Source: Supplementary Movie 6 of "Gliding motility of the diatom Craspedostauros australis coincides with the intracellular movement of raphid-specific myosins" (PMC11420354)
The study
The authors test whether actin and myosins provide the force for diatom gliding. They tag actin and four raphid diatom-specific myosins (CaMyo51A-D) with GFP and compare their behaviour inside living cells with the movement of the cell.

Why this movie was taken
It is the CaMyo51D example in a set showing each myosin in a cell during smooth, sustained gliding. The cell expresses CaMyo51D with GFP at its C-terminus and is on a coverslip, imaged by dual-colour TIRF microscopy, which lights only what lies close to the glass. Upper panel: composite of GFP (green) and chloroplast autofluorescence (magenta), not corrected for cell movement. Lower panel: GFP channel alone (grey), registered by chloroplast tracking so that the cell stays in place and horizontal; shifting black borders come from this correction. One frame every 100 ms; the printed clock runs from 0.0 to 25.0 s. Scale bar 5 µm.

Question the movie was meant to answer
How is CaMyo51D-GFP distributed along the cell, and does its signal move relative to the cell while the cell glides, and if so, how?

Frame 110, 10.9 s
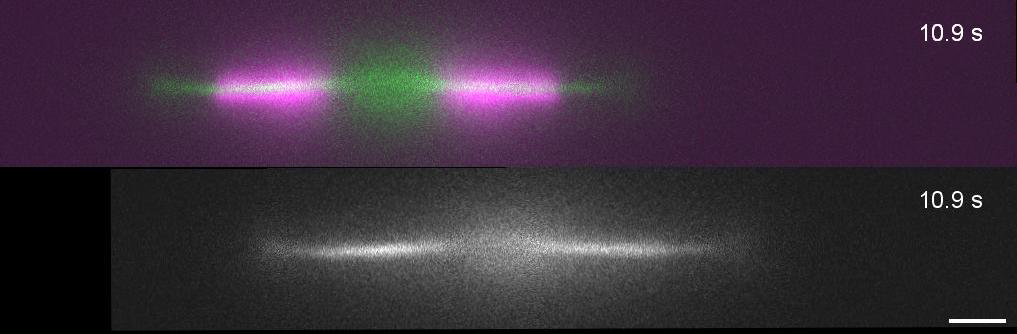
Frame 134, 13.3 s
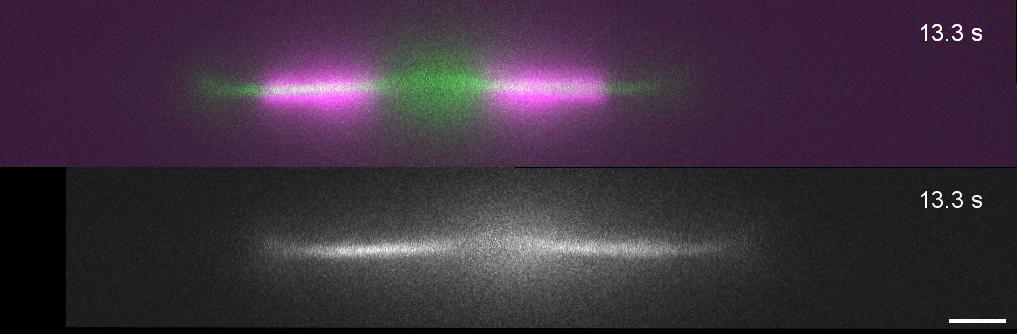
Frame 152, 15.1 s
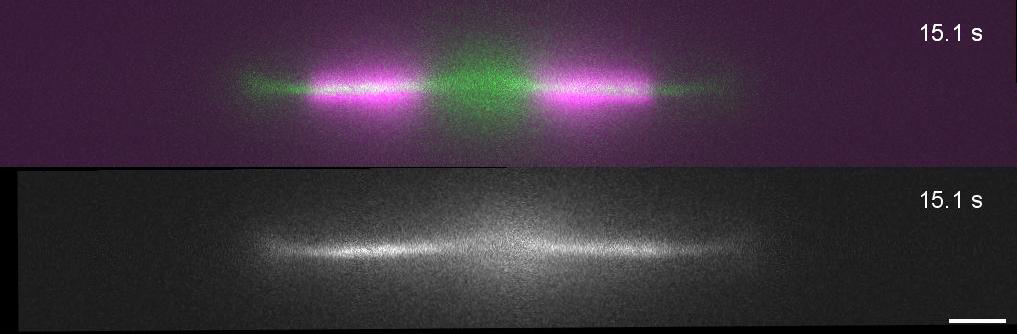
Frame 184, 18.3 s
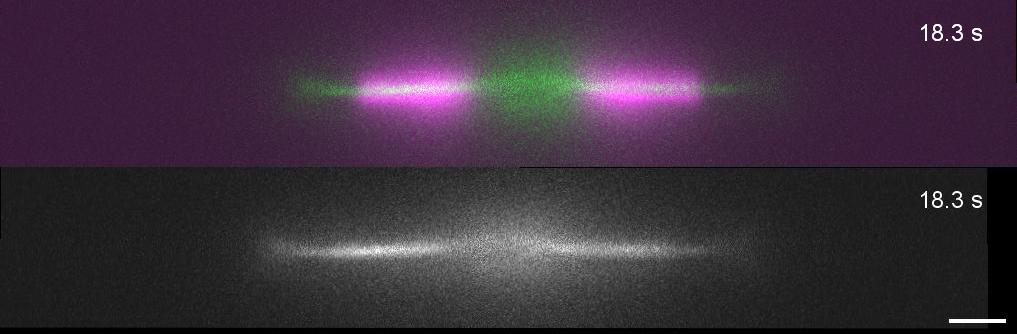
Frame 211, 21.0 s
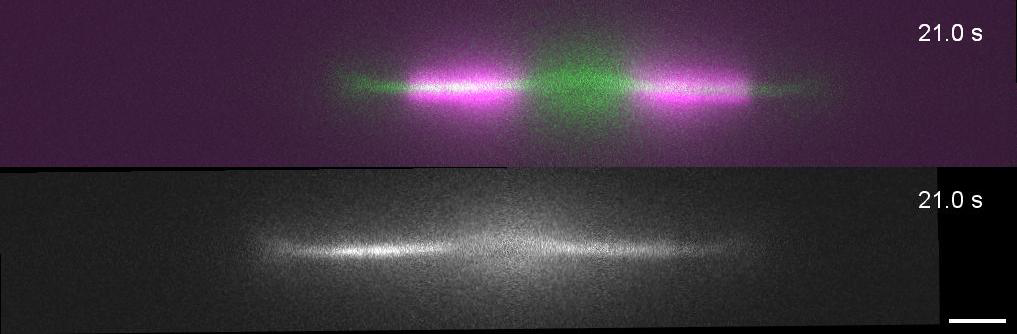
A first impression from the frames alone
Clusters run inward in one branch and outward in the other, which raises the question of track polarity. The notes record clusters running from apex to centre in the leading branch and from the nodule side to the apex in the trailing branch (9.4-11.8, 14.8-16.0 and 19.2-21.0 s). Established knowledge: a myosin normally walks one way on a polar filament, and diatom raphes have paired actin bundles. Inference: either actin polarity runs in one direction across the whole cell at this moment, or the two bundles of each branch are antiparallel and the cell selects one per branch. The second would give a ready mechanism for reversal. It may also explain the companion CaMyo51D movie cited in the summary, where clusters converge from both ends.

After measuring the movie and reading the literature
Diatom motors all run backwards; paper says so
In this one gliding diatom the tagged motor clusters clearly drift rearward in the front half of the cell and probably also in the back half, which looks like "inward" in front and "outward" behind; the source paper already reports this and already asks what it means for the direction of the actin tracks.

As a Craspedostauros cell glides, its CaMyo51D clusters should, on the standard model, be pulled rearward relative to the cell along actin beneath the raphe. The first reader saw clusters moving toward the centre in the leading branch and away from it in the trailing one, and asked what this implies for track polarity. Polarity itself cannot be measured here, and the lane test that could have hinted at it was inconclusive.

The leading branch is secure in this one cell. Clusters move rearward in 9 of 9 time blocks, at about 1.5 times cell speed, so they slide backward even relative to the glass; a pattern stuck to the glass fits worse. The trailing branch is rearward in 8 of 8 blocks, but faster than the cell in only 5, with a pooled ratio of 1.0. Two of the three named windows fit faster motion. GFP-actin in a gliding cell also shows a side-lobe at glass speed and overlapping directional asymmetry, so part or all of the trailing signal may be optical. The observation is therefore partly confirmed.

Inward in front and outward behind is a single rearward direction described from the cell centre. By itself it fits one uniform polarity. Two other CaMyo51D cells do not: in Movie 14 both branches run inward, and in Movie 15 the same right branch runs outward and later inward. If the motor walks one way, that branch must offer track for both directions. The reader's antiparallel-bundle idea is viable, but so are mixed bundles and a reverse-walking myosin, which the reader did not list.

I tried the reader's own test. Directional power was measured across the width of the raphe; injected spots two pixels off-axis were recovered at roughly the right offset, yet outward and inward periods in Movie 15 gave no consistent lane. The optical blur is wide, so this neither supports nor refutes lane selection.

The source paper contains all the main points. It states that CaMyo51B-D spots move opposite to the cell, shows this movie's kymograph in Fig. 3d and the convergent and divergent cases in Fig. 6. Its Discussion lists antiparallel bundles, bidirectional bundles and a minus-end motor as explanations for reversal and adds apical loops as a continuous track. A reviewer raised the same question, and a later paper on this species cites same-direction motion in both branches. I found no published measurement of filament polarity in a diatom raphe; the question stays open, but raising it is not new. My absolute speeds are lower than the paper's (cell 1.8 against about 2.5 µm/s in Fig. 3d), so ratios are more reliable.

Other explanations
1. Glass-fixed modulation (uneven illumination, trail or glass contact) moving at minus cell speed. Against in the leading branch (ratio 1.5; r 0.009 v 0.096 at long lag). Not excluded in the trailing branch: pooled ratio 1.0, and GFP-actin in a gliding cell also has a rearward excess at minus cell speed (0.465 v 0.360 trailing, 0.430 v 0.271 leading). About 35% as the main cause in the trailing branch.
2. One uniform actin polarity over the cell: fits Movie 6 alone; contradicted in 2 of 2 other D movies if the motor walks one way. Under 10%, as these are other cells.
3. Two antiparallel bundles, one selected per branch: compatible, about 35%. Lateral-lane test: injected spots at -2, 0, +2 px return -1.8 to -2.3, -0.1 to -0.3, +1.4 to +2.0 px, so the estimator works on injections. Movie 15 right branch: outward -0.40 and -1.21; inward +1.12, -1.18 and -0.02 px. Inward periods disagree with each other, so the test gives no support; blur makes it no refutation.
4. Mixed (bidirectional) bundles: compatible, about 35%. Opposite traces cross in one branch of Movie 15, lanes unresolved.
5. A minus-end-directed myosin, or clusters carried by another motor: compatible, about 20%.

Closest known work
Nearest: PMC11420354 (source; opened): same observation, same polarity question, same candidate answers. Left as new: nothing in the finding; only my inconclusive lane test. PMC13056149 (opened at keyword passages): same species; cites the source for same-direction motors in both branches and for tug-of-war; about path curvature, no filament polarity in the passages read. PMC11962607 (opened at keyword passages): other raphid diatoms; cites bidirectional myosin movement; no actin polarity data in the passages read. Listings only, not opened: PMC3953408 (turnaround on circular actin bundles in root hairs), PMC10412601 and PMC12019134 (actin arrangement in apicomplexans by tomography). No measurement of raphe actin polarity surfaced in 6 searches of open literature.

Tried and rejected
Against my reading: trailing pooled ratio 1.0 and 3 of 8 blocks at or below cell speed; trailing asymmetry overlaps the actin control; actin control has its own rearward side-lobe; CaMyo51B Movie 10 fits -3.0 (trailing) and -2.0 µm/s (leading) with the cell at 3.0-3.2, so my method did not recover the paper's faster-than-cell speeds there; after reversal in Movie 12 the right half gives +3.0 with the cell at -3.7 (ratio 0.8; before reversal 1.45); Movie 12 left half nan. My leading ratio of 1.5 is below the paper's mean of 1.8 for D.
Lane test: works on injections, no reproducible lane in Movies 15, 14 or 6; the Movie 6 trailing offset (-1.78 px; blocks -1.62 to +0.28) is not accepted because the signal is weak. Long-lag trailing fit gave nan at its best ratio and was not used. First kymograph script failed, redone. Figs 3 and 6 were viewed before the measurements were finished, so the reading was not blind to the paper.

